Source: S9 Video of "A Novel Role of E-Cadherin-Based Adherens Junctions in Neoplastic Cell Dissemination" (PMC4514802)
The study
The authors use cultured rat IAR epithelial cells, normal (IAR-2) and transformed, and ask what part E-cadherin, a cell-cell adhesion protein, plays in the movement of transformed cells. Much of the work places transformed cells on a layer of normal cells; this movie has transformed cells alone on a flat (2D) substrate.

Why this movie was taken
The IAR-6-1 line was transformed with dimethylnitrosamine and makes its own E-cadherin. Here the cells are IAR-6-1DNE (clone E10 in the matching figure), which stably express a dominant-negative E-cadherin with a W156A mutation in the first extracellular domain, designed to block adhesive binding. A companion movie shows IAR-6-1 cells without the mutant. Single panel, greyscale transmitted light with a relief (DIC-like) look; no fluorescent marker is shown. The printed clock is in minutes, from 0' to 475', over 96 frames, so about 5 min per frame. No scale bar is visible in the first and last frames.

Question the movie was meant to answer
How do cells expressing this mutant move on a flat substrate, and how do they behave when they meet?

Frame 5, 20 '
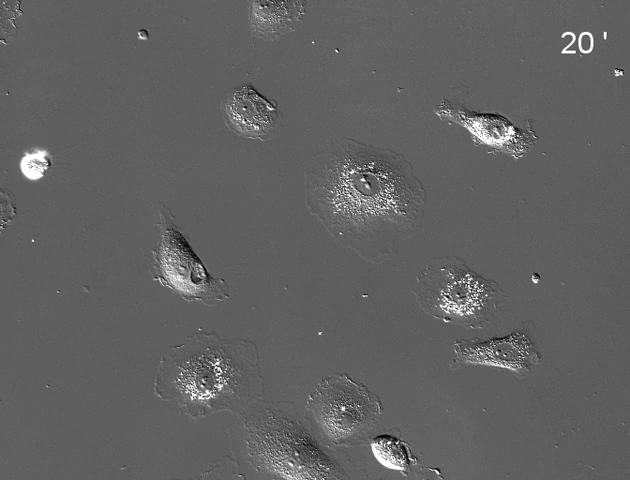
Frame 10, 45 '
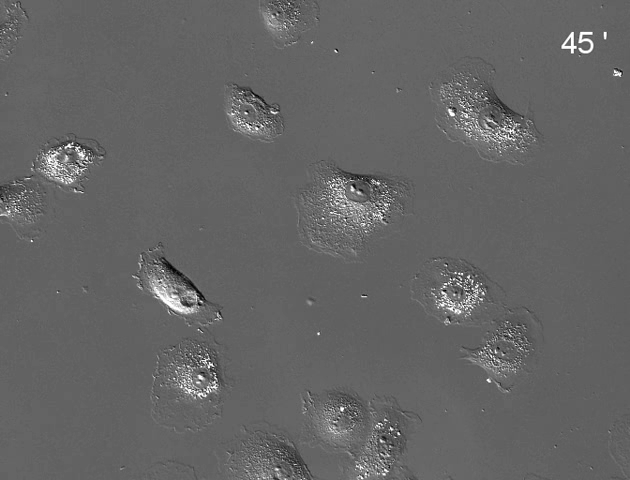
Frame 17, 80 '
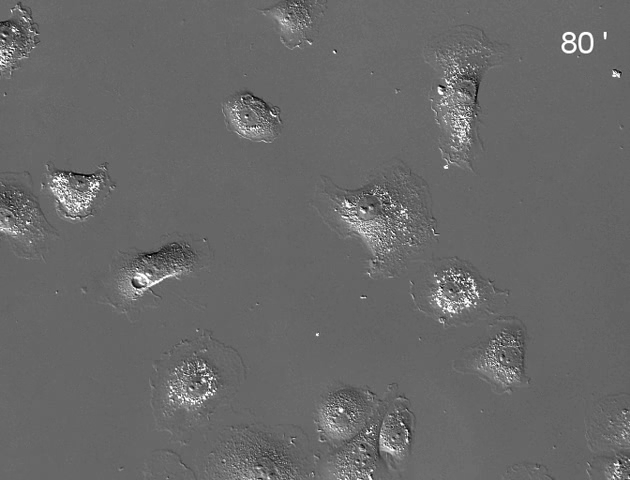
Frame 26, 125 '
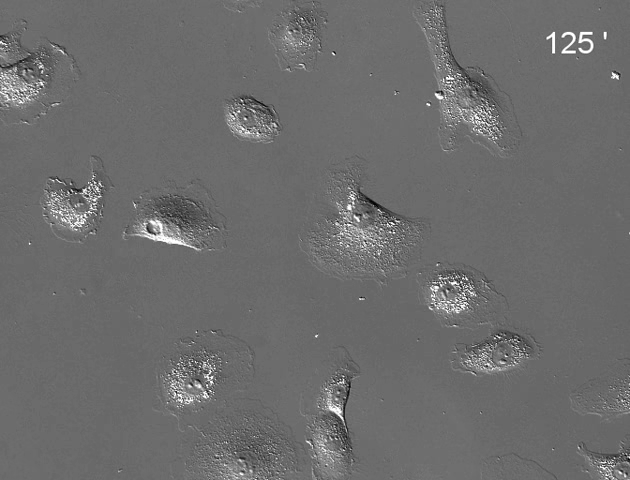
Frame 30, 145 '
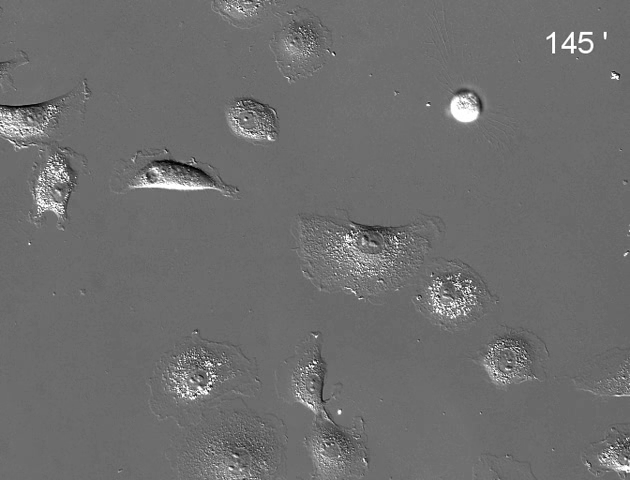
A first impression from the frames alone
The same cell may collapse and respread about every 85 to 95 minutes. Seen: the cell is most compact and bright near 20, 105, 190, 285, 370 and 460 min (frames 5, 22, 39, 58, 75, 93) and respreads between these times. It never visibly divides and stays near one place. Inference: this could be a slow relaxation oscillator of myosin contraction and substrate adhesion, with the first full rounding an extreme cycle and not an aborted mitosis. The notes treat each collapse as a separate accident. Caution: I picked the minima after the fact from sampled frames. The cell is also narrow at 145 to 160 and 310 min, lies partly outside the field near 370 min, and meets neighbours near some collapses.

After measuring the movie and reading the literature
Cell shrinks and respreads without a detectable rhythm
One crawling tumour-line cell pulls in and flattens out again many times in eight hours, once rounding up for about 15 minutes without visibly dividing, but measuring it frame by frame gives no support for a regular 85 to 95 minute beat.

Tests first. The claim needs a periodic area trace in this cell, the same in other cells, and a contractility test. The first came out against it. The second failed technically. The third cannot be done on an unmarked movie.

A granular cell at the left edge of a movie of transformed rat epithelial cells was proposed to collapse and respread every 85 to 95 minutes. I followed it through all 96 frames; it is probably one cell throughout, though partly outside the picture for a while around 345-425 minutes.

The shape changes are real. By 20 minutes the cell has rounded into a blebbed sphere with about a third of its former area. It stays so for roughly 15 minutes and flattens again as one cell. Later it repeatedly narrows, forms crescents, and spreads. Five of the six listed times fall within one frame of a measured minimum, and the sixth is close to a dip at the end. The first reader's times were therefore fair.

The beat is not supported. Other minima fall between the listed ones, at 155 and 315 minutes, and the one at 155 is deeper than the listed one near 100 minutes. Power at 80-100 minutes is what a rhythmless trace with the same short memory gives (p=0.79), and autocorrelation at 85-95 minutes is negative. The same test finds an injected 90-minute rhythm as strong as the noise in 97% of trials; a weaker one was not tested. A complete 90-minute chain can be picked from 90% of rhythmless traces with two frames of tolerance, and from 48% with one.

Some results lean the other way. Frames 47-60 were hand traced and come out too small; enlarging them lowers the p value to 0.23, and keeping the clipped frames lowers it to 0.12. None is significant, but five possible cycles in one cell cannot exclude a weak rhythm.

The best account is ordinary crawling with irregular retraction and repolarisation, with neighbours contributing in the middle of the movie. The deepest and last contractions occur with no cell touching. The force behind retraction is inferred.

The first rounding may be a brief interphase detachment or a failed mitosis; no DNA is marked. One other cell here behaves alike. One clear division in the control movie differs, with a longer smooth sphere that splits.

The paper uses this movie only for individual migration. Compaction and repolarisation over about 100 minutes is published for confined cells, and interphase rounding after adhesion loss is known.

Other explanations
1. A real 85-95 min contraction/adhesion oscillator: about 5%. For: 5 of 6 listed times match minima. Against: p=0.12-0.79 in every treatment of the area trace, off-beat minima at 155 and 315 min. Needed and missing: longer record, more cells, a myosin or RhoA reporter, ROCK inhibition.

2. Neighbour contact triggers each collapse: about 5% as sole cause, plausible as a contributor. For: a neighbour's lamella overlaps or touches the cell around 145-200 min and a neighbour is pressed against it at 220-290 min. Against: the deepest collapse (20-30 min) and the last (460-470 min) have no touching cell in view. Contact was judged by eye, not measured.

3. The first rounding is an abortive mitosis (slippage or failed cytokinesis): about 15-20% for that event. For: bright sphere; possibly two nuclear discs at frames 9-10. Against: nucleus still visible at frame 4, a lopsided blebbed sphere for only 15 min, whereas the one clear S8 division shows a smooth sphere for about 25 min and then splits (n=1). A DNA marker is needed.

4. Border clipping: explains most of the 370 min depth, not the other minima.

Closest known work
Nearest, PMC7153896 (passages opened): MDA-MB-231 cells on short microlanes compact when the front stops and then repolarise, about 100 min on average for depolarisation plus repolarisation. Same: compaction, repolarisation, similar time scale. Different: confinement produces that rhythm; this cell is unconfined and no rhythm was detected.

PMC10165398 (passages opened): interphase HeLa cells round actively, via ROCK, after partial loss of adhesion and can respread. Different: enzymatically induced; here spontaneous, unmarked.

PMC2779654 (passages opened): same lab, IAR-6-1 cells lack contact paralysis and overlap lamellae; no single-cell area series in the passages read.

Abstracts only: PMC7380942 (Rho/Rac waves and protrusion-retraction), PMC8124513 (spontaneous detachment and reattachment of cancer cells).

Left as new: nothing for the rhythm. At most, two unmarked rounding-and-respreading events in this clone.

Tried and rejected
Automatic tracking of five control cells: large gaps from merging, not used. Bright-sphere detector: also fires on normal granular cells, not used. Watershed failed or merged cells at most of frames 47-59 and 82 and was replaced by hand traces. A comparison of mean area at listed and unlisted frames, and single-frame percentiles, were dropped: the first mixes hand-traced with automatic frames, and the second penalises one-frame offsets.

